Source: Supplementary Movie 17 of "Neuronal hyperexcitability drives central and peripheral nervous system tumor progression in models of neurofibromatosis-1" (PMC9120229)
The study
The authors ask how mutations in the neurofibromatosis-1 gene (Nf1) affect the electrical activity of central and peripheral neurons, and whether this matters for nervous system tumours. They compare neurons from mice with different Nf1 mutations and apply drugs. The Nf1 protein, neurofibromin, is a negative regulator of RAS.

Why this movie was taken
It is the after-treatment recording of a pair (Movie 16 is before treatment). The culture is of primary dorsal root ganglion (DRG) sensory neurons from postnatal day 4-10 Nf1+/neo mice (one normal and one inactivated Nf1 copy), grown for about 10 days and given the pan-RAS inhibitor IN-1 (methods: 1 µM, 3 min). The cells are loaded with the dye Fluo-8, shown in grey, which brightens when calcium inside the cell rises. Single panel, wide-field imaging, ×10 objective. Methods give 15 Hz and a 1 × 1 mm field at 2048 × 2048 pixels; this file is 300 × 300 pixels with 300 frames, no clock or scale bar, so its playback timing and scale are uncertain.

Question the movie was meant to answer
What calcium activity do Nf1+/neo DRG neurons show when RAS is inhibited?

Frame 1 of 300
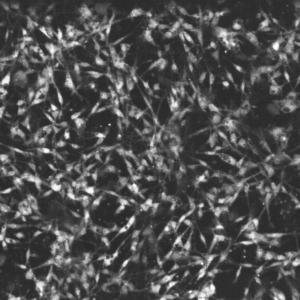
This is a dissociated sensory ganglion, in which DRG neurons share the dish with glia and other support cells. Many of the slender, two-ended cells, some lined up in chains, are probably Schwann cells or fibroblasts, while the fewer large, rounded, often dimmer bodies are candidate neuronal somata. No cell-type marker confirms this, and Fluo-8 loads any living cell.

When a sensory neuron fires, depolarisation opens voltage-gated calcium channels, and calcium flooding the soma brightens Fluo-8 quickly; pumps and buffers then clear it more slowly. Spikes themselves are not recorded, only this calcium consequence. Neurofibromin speeds GTP hydrolysis by RAS, so losing one working Nf1 copy should leave RAS more active. The experiment asks whether that RAS activity sets the neurons' excitability. Because IN-1 acts for only minutes, any effect would more likely come through rapid signalling to channels than through new gene expression.

At this moment the culture is dense and the cells retain dye, with intact, extended shapes, so they appear viable under the inhibitor. Differences in brightness between cells could reflect resting calcium, dye loading, thickness or focus. One frame cannot show who is active; transient rises against each cell's own baseline will.

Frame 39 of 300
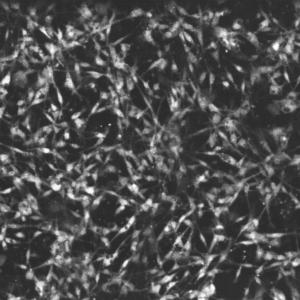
One compact cell in a crowded patch of the culture raises its calcium and begins to clear it while the cells touching it hold steady. Its Fluo-8 signal climbs from about frame 15 to 20, peaks near frame 32 and has lost about half its rise by frame 39. Because its neighbours do not follow, this is an event within one cell rather than a wave or a shift in focus.

The climb takes more than ten frames. A single spike should lift calcium within a frame or two at 15 Hz, so a slow source fits better: release from the endoplasmic reticulum through IP3 receptors, or a spike burst summing in a neuron. Its body is compact and at least as broad as the spindle-shaped cells around it, so size does not settle which it is.

It is not the only active cell. A triangular cell far across the culture climbs gradually from about frame 14 and is near its peak at frame 39. A large, faint, rounded body in a gap among spindle-shaped cells, a candidate neuron partly out of focus, begins to brighten near frame 31 and is almost at its brightest by 39. So RAS inhibition has not silenced every cell, and if that body is a neuron, not every neuron either.

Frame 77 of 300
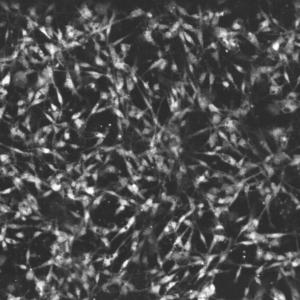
Several cells clear calcium over this interval, and a new one flares at its end. The compact cell from the last note is back near its starting level by about frame 50. The triangular cell peaks near frame 40 and recovers by about 60. A rounded cell near the culture's edge peaks near frame 47 and declines much more slowly. Reversible signals in intact cells argue against dye leak or death.

The large, faint, rounded candidate neuron peaks near frame 41 and is back at its baseline by about 55, while the cells bordering its gap stay steady. Its size and shape suggest a neuronal soma, partly out of focus. Its rise took about ten frames and its fall about as long. That would fit a burst of spikes followed by removal through pumps, exchangers and mitochondria, but the gradual rise would equally fit store release, and no spike is recorded.

A second faint, rounded, out-of-focus cell, in a gap near the corner of the culture, stays at baseline until about frame 72 and is at its peak at 77. The active cells peak at different frames and most others hold steady, so the activity is sparse and uncoordinated. Whether RAS inhibition has reduced it cannot be read from this recording alone.

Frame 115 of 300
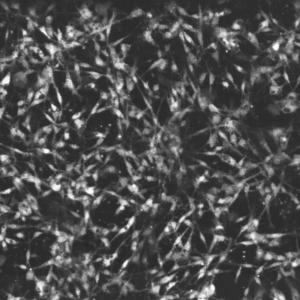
The compact cell in the crowded patch fires off a second calcium transient and clears it, while the cells touching it stay steady. Its Fluo-8 signal starts to rise near frame 88, peaks near 100, is largely gone by 109 and is back among its dim neighbours by about 113. It has the same position and outline as the cell that peaked near frame 32, so this is one cell releasing or admitting calcium repeatedly, with a gap of about 68 frames, or 4 to 5 seconds if 15 Hz holds.

This rise is at least as large as the first, and its near-complete return shows that pumps and buffers still work. Repeated, self-contained rises could come from IP3-driven store release in a glial cell, or from spike bursts in a neuron. Schwann cells in DRG cultures show spontaneous calcium oscillations of their own (PMC12950554), so repetition alone does not identify a neuron.

The faint rounded cell near the corner, which was at its peak at frame 77, is back at rest by about 85. The large, faint candidate neuron in the gap stays at baseline throughout. Activity under RAS inhibition therefore remains sparse and unsynchronised.

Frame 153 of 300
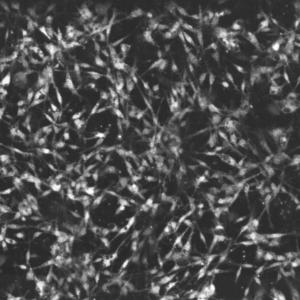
A slender cell beside a gap sends a calcium rise from the far end of its process into its body, then holds it up, a different pattern from the brief transients seen earlier. The far tip of the process brightens first, between frames 132 and 133; the rise then moves along the process and reaches half its height in the body near frame 136, with the body brightest around 140 to 145. The process did not grow; calcium rose in a branch already there, making it visible against the dark gap.

The spread covers roughly 60 µm, if the file shows the full 1 mm field, in about four frames. A spike would cross that distance in well under one frame, so the delay favours a regenerative wave of store release, probably through IP3 receptors, travelling inside the cell. The cell's slender, Schwann-like shape also suits this. A thin process has more membrane for its volume and fills faster than a body, which could explain part of the lag, so a neuron is not excluded.

Both parts remain raised at frame 153, although the process tip is already fading. Touching cells do not follow, the compact cell in the crowded patch is at rest, and the large, faint candidate neuron stays at baseline. Individual cells can therefore still mount strong calcium signals under RAS inhibition.

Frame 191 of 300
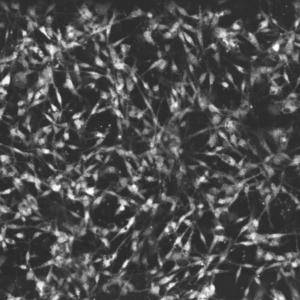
Calcium activity becomes the busiest so far: while the slender cell clears its prolonged rise, at least six other cells flare within about 25 frames. The slender cell has lost half its rise by about frame 160 and is close to rest by 180, with shape and position unchanged. Its process has not retracted; its calcium has fallen, which argues against membrane damage or overload.

The large, faint candidate neuron brightens from about frame 160, peaks near 165 and is at rest by 180, its second transient. The faint rounded cell near the corner has its second at the same time, also peaking near 165. The compact cell in the crowded patch has its third, but it starts near 157, creeps up to a lower peak near 174 and takes until about 188 to clear, so its release or entry is less abrupt this time. The triangular cell across the culture peaks near 177, more strongly than before, and a rounded cell near the edge near 178.

These cells lie far apart, peak up to 14 frames apart and leave cells between them steady, so no wave links them. A shared trigger such as diffusible ATP could bring their events close together, but chance overlap of independent repeating cells is enough. Cells under RAS inhibition, including candidate neurons, clearly remain able to respond.

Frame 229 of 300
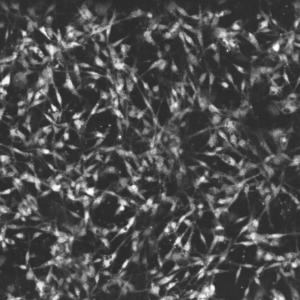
Activity thins out after the burst of transients but does not stop. The compact cell in the crowded patch, the slender cell and the large, faint candidate neuron all stay at rest, and the triangular cell, which peaked near 177, is fully recovered by about 200. Calcium handling in these cells has therefore reset rather than failed.

Other cells are active. A faint, curved cell in the crowded area brightens from about frame 200, peaks near 213 and is still partly raised at 229. A small triangular cell beside a gap, already raised at frame 191, reaches its peak near 217 and then falls. Such slow rises, lasting tens of frames, suit store release followed by calcium entry better than a single spike, though repeated firing could also sustain them. The faint rounded cell near the corner begins another transient near frame 225 and is at its peak at 229, its third. Its gaps are about 88 and 64 frames, so it repeats but not on a strict clock.

This mixture of resting and active cells means the quieter stretch cannot be read as RAS inhibition shutting the culture down. Single spikes could still go undetected, because one spike admits little calcium and its signal would be weak in a dim or out-of-focus soma.

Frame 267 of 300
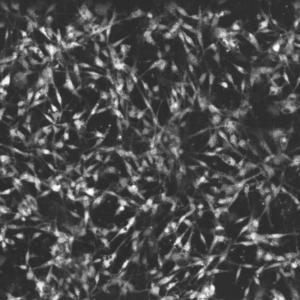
The compact cell in the crowded patch has its fourth calcium transient. Its Fluo-8 signal starts to rise near frame 238, peaks near 252 and is back among its dim neighbours by about 263, and again the cells touching it stay steady. Position and outline match the cell that peaked near frames 32, 100 and 174. The gaps of about 68, 74 and 78 frames make it a roughly regular oscillator, slowing slightly.

After its low, broad third transient, this one returns to nearly the height of the second, so stores or channels have recovered. A rise spread over more than ten frames and repeated at near-regular intervals fits cycles of store release and refilling, as in many non-neuronal cells. A neuron bursting rhythmically would look similar at this resolution. The time course in seconds cannot decide between them while the true frame interval is uncertain.

The faint rounded cell near the corner, at its peak at 229, is at rest by about 237, and the faint curved cell recovers by about 250. The large, faint candidate neuron holds its baseline. Activity under RAS inhibition is therefore intermittent rather than abolished, with each active cell keeping its own schedule.

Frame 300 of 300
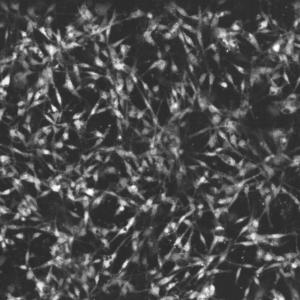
The large, faint, rounded candidate neuron has its third and fastest calcium transient. Its Fluo-8 signal is at rest until about frame 274, peaks near 279 and is back at baseline by about 287, while the spindle-shaped cells at the edge of its gap stay steady. It is the same body that peaked near frames 41 and 165, so it repeats at gaps of about 115 to 125 frames. This rise takes only about five frames, faster than the earlier two, which would fit a spike burst followed by clearance. Its identity remains a guess, because it is out of focus and unmarked.

Other cells are starting up as the recording ends. The triangular cell across the culture climbs from about frame 285 and the faint rounded cell near the corner from about 295, both still rising at frame 300. Cells keep their dye, but some have shifted or changed outline since frame 1, so the culture is slowly moving as well as signalling.

Across the recording, this Nf1+/neo culture under RAS inhibition shows sparse, reversible calcium events that several cells repeat. Activity is not abolished. Whether IN-1 lowered it needs treated and untreated recordings of the same cells, and a neuronal marker is needed to say whose activity it was.

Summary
Sensory neurons that fire admit calcium through voltage-gated channels, then pumps and buffers clear it. Glia can raise calcium by IP3-driven store release, and Fluo-8 reports both. In this mixed Nf1+/neo culture under IN-1, most cells held steady calcium, while about a dozen scattered cells produced about two dozen clear transients, several of them repeatedly. One compact cell in a crowded patch peaked near frames 32, 100, 174 and 252. A large, faint candidate neuron peaked near 41, 165 and 279, and another faint rounded cell near 77, 165 and 229. A triangular cell peaked near 40 and 177. A slender cell raised calcium from its process tip into its body between frames 132 and 137 and recovered by about 180. Frames 157 to 190 were the busiest; no interval was silent. At 15 Hz the movie lasts 20 seconds, but some cells shift or change outline within it, probably too fast for crawling, so recorded frames may have been skipped and conversions to seconds are insecure.

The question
This movie answers it partly. It shows that this Nf1+/neo DRG culture keeps sparse, reversible, often repeating calcium events under RAS inhibition. It does not show that IN-1 reduced activity. Movie 16, before treatment, does not show the same cells, and counted the same way it has about 20 clear transients against 24 here, so this pair shows no obvious fall in the number of events across all cells. That count mixes neurons with support cells and comes from one field each; an effect confined to neurons could be hidden in it. A vehicle control, repeated cultures and the same marked neurons before and after are needed. Nor does the movie establish neuronal firing: the strongest events came from unmarked cells that could be glia, the large candidate neuron is out of focus, and single spikes could be missed.

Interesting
First, the slender cell's calcium rise began at the far tip of its process and reached its body about four frames later (132 to 136). A spike would cross in less than one frame, so this looks like store release spreading inside the cell, although a thin process also fills faster than a body. I am confident of the order, less of the cause. Tetrodotoxin against IP3-receptor blockers, then neuronal and Schwann-cell staining of the same field, would test it.

Second, the compact cell repeated at gaps of about 68, 74 and 78 frames, with a lower, broader third event near 174. This could be store release and refilling, or rhythmic bursting. Schwann cells in DRG cultures oscillate spontaneously (PMC12950554). I am confident that it is one cell. Removing external calcium, or blocking spikes, during a longer recording would separate these.

Third, distant cells, including both faint rounded candidates near frame 165, flared together between about 157 and 190 without a wave crossing the cells between them. A shared diffusible signal such as ATP, or chance, could explain it. Confidence in any link is low; longer recordings with and without purinergic blockers, tested against shuffled event times, would tell.

